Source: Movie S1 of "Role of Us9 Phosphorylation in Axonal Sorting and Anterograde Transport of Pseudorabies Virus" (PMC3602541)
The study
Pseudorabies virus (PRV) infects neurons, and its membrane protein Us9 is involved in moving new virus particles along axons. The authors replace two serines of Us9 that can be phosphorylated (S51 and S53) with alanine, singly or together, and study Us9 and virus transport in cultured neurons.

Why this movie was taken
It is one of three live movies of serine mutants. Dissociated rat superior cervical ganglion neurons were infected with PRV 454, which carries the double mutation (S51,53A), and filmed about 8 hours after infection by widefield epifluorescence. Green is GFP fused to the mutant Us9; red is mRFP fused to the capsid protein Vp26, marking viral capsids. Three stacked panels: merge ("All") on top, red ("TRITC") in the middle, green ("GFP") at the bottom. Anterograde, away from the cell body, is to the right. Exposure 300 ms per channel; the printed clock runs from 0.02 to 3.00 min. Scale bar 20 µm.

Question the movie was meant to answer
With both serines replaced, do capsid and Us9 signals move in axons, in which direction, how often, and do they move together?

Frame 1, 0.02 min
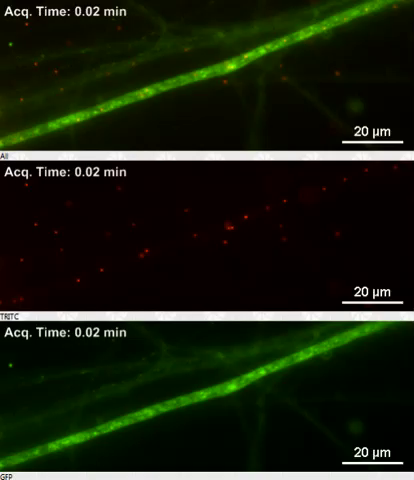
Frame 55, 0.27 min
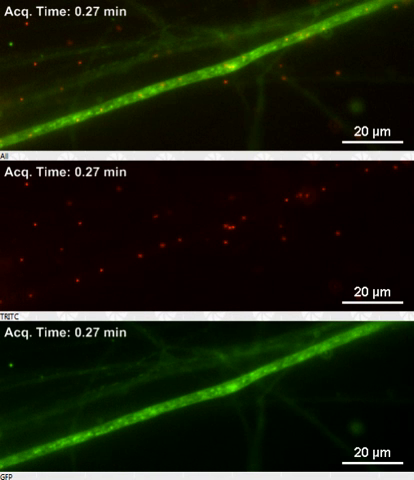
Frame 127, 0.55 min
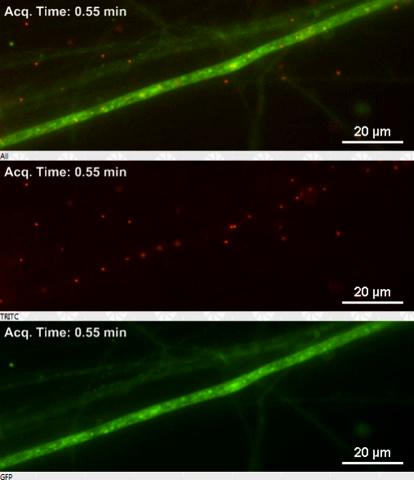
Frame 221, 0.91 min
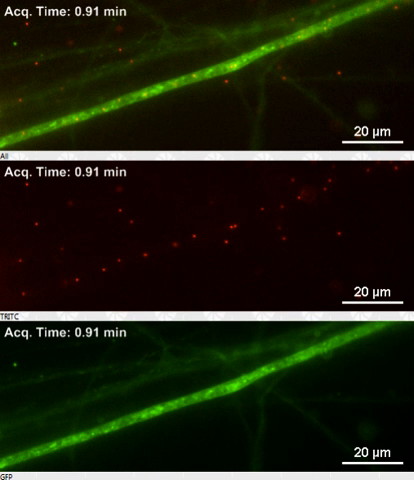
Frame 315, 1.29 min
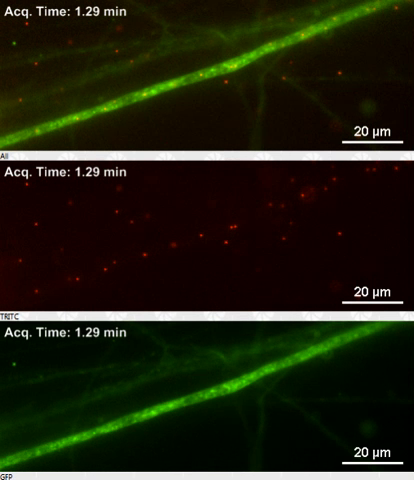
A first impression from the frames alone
A capsid wanders as if diffusing in one dimension, without settling into motor runs. Seen: this capsid shuttles forward and back along one line for the whole movie, including while bundle capsids are almost still. It reverses over several micrometres and shows almost no sideways spread. My earlier track analysis gave squared displacement growing in proportion to time, at about 0.3 µm²/s. Established: capsid-sized particles in crowded axoplasm are usually expected to diffuse far more slowly than in water, so free movement over more than 10 µm inside a thin neurite would be surprising. Inference: it may be a virion sliding on the outer surface, a capsid in an unusually open or swollen process, or cargo held by weakly bound or opposing motors. If common, such particles would inflate counts of bidirectional transport.

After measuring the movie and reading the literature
A virus particle wanders randomly along one line
In a movie of virus particles carried along nerve fibres, one faint particle beside the fibres jitters back and forth along a single invisible line for three minutes much like a diffusing bead, and keeps going while the motor-driven particles around it slow to a near halt.

What is missing comes first: nothing in this file can show whether the particle is inside or outside a process, and the process itself is not visible in GFP. What follows concerns one particle of 53 tracks.

Most red particles in this movie run along an axon or sit still. This one does neither. It is a faint spot a few micrometres below the bright axon bundle, just past the bend. Followed without a gap for three minutes, it shuttles along one shallow curve, covering 14.3 µm of line with 0.24 µm of sideways spread, and ends 10 µm from its start.

Over the whole track the motion passes tests for a random walk. Successive steps are uncorrelated, direction runs are no longer than in shuffled steps, and displacement variance grows as free diffusion allows. The diffusion coefficient is about 0.2-0.4 µm²/s, consistent with the first reader's 0.3. A motor-carried particle in the same field makes 91% of its steps forward, and measurable fixed spots move under 0.1 µm per step.

Some measurements go against simple free diffusion. The first minute looks confined, with a lower coefficient, and ends in a two-step jump of 5.3 µm at motor-like speed. Net movement is rightward.

Motor traffic fades during the recording: the fraction of large steps among other particles falls from 10% to 0.4%, while the wanderer keeps moving. Its steps even grow, though it also dims and blurs, so part of that may be measurement noise. Persistence argues against motors, but reversals quicker than 1.4 s would escape us.

I lean, little better than evenly, to a virion held to the outside of a fine process and sliding along it. HSV-1 virions diffuse freely on cell surfaces, and papillomavirus diffuses almost one-dimensionally on thin protrusions, the nearest known result. HSV-1 capsids in the nucleus move several times more slowly. Against this, PRV just released from PK15 cells stays confined. Absence of GFP on the particle decides nothing, because other red particles lack it too. An unbound capsid inside, or back-and-forth motor transport like that of pUL37-mutant capsids, remains possible.

The source paper sorts capsids by hand into anterograde, retrograde and stalled; I found no mention of this motion. It was not found in Movie S2, where two short tracks were left unchecked, and S3 is not testable. With one particle, no link to the Us9 mutation and no effect on the counts can be claimed.

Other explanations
1. A capsid or enclosed virion diffusing inside a thin neurite, motors unbound: about 25-30%. For: long one-dimensional path, early confinement then a hop. Against: D several-fold above nuclear capsid values; no GFP-labelled process.
2. Opposed or weakly bound motors ('ping-pong', reported for PRV/HSV-1 pUL37 R2-mutant capsids): about 15-18%. For: near-zero net motion is known for alphaherpesvirus capsids; the jump at 63-66 s averages about 1.9 µm/s, a motor-like speed; net movement is rightward. Against: no excess of runs or step correlation at 1.4 s; motion does not fade while other transport falls to near nil. Reversals faster than 1.4 s cannot be excluded.
3. Particle on a swinging tether or a process itself moving: about 5%. Against: 14 µm along a fixed curve with 0.24 µm spread.
4. Stage drift, repeated frames or several particles linked as one: under 3%. Fixed spots are still, only one spot occupies the corridor, true time points were used.

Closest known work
Nearest: PMC2518865 (passages opened): HPV-16 pseudoviruses on HeLa protrusions show fast random motion limited by protrusion width to almost one dimension. Same geometry and mode; different virus and cell; threshold D >0.002 µm²/s. What is left as new is one PRV particle doing this over 14 µm beside axons.
PMC9412521 (passages opened): single HSV-1 virions on CHO/HaCaT cells diffuse freely or confined and switch. Same virus family; two-dimensional, not neurons.
PMC2777510 (passages opened): review; short fast diffusion carries viruses several µm on the plasma membrane.
PMC5749899 (passages opened): R2-mutant PRV/HSV-1 capsids ping-pong in axons with near-zero net displacement. Same axonal setting; described as bidirectional transport, different mutation.
PMC4256261 (passages opened): newly released PRV is confined at the PK15 cell surface; differs.
PMC8673650 (passages opened): HSV-1 capsids in the nucleus, D 0.04-0.09 µm²/s, subdiffusive.
PMC2677547 (passages opened): oscillatory early CAV-2 movements in motor neurons.
PMC11023632 (passages opened): PRV release from neurons; no relevant surface diffusion in the searched passages.
PMC528757: not in the open collection.

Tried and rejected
Treating all 745 file frames as independent: rejected, only 125 are distinct. A GFP-labelled process under the path: none seen. GFP-Us9 on the particle, with offsets for channel shift: nothing peaked at the particle; not decisive. Constant-velocity segments: no excess. Early confinement then a hop: suggestive only, windows chosen after seeing the track. Growing steps as a real speed-up: not claimed as such, since the spot dims and blurs. Automatic tracks in Movie S3: rejected as noise. First analysis of the other movies failed on an indexing error and was redone.

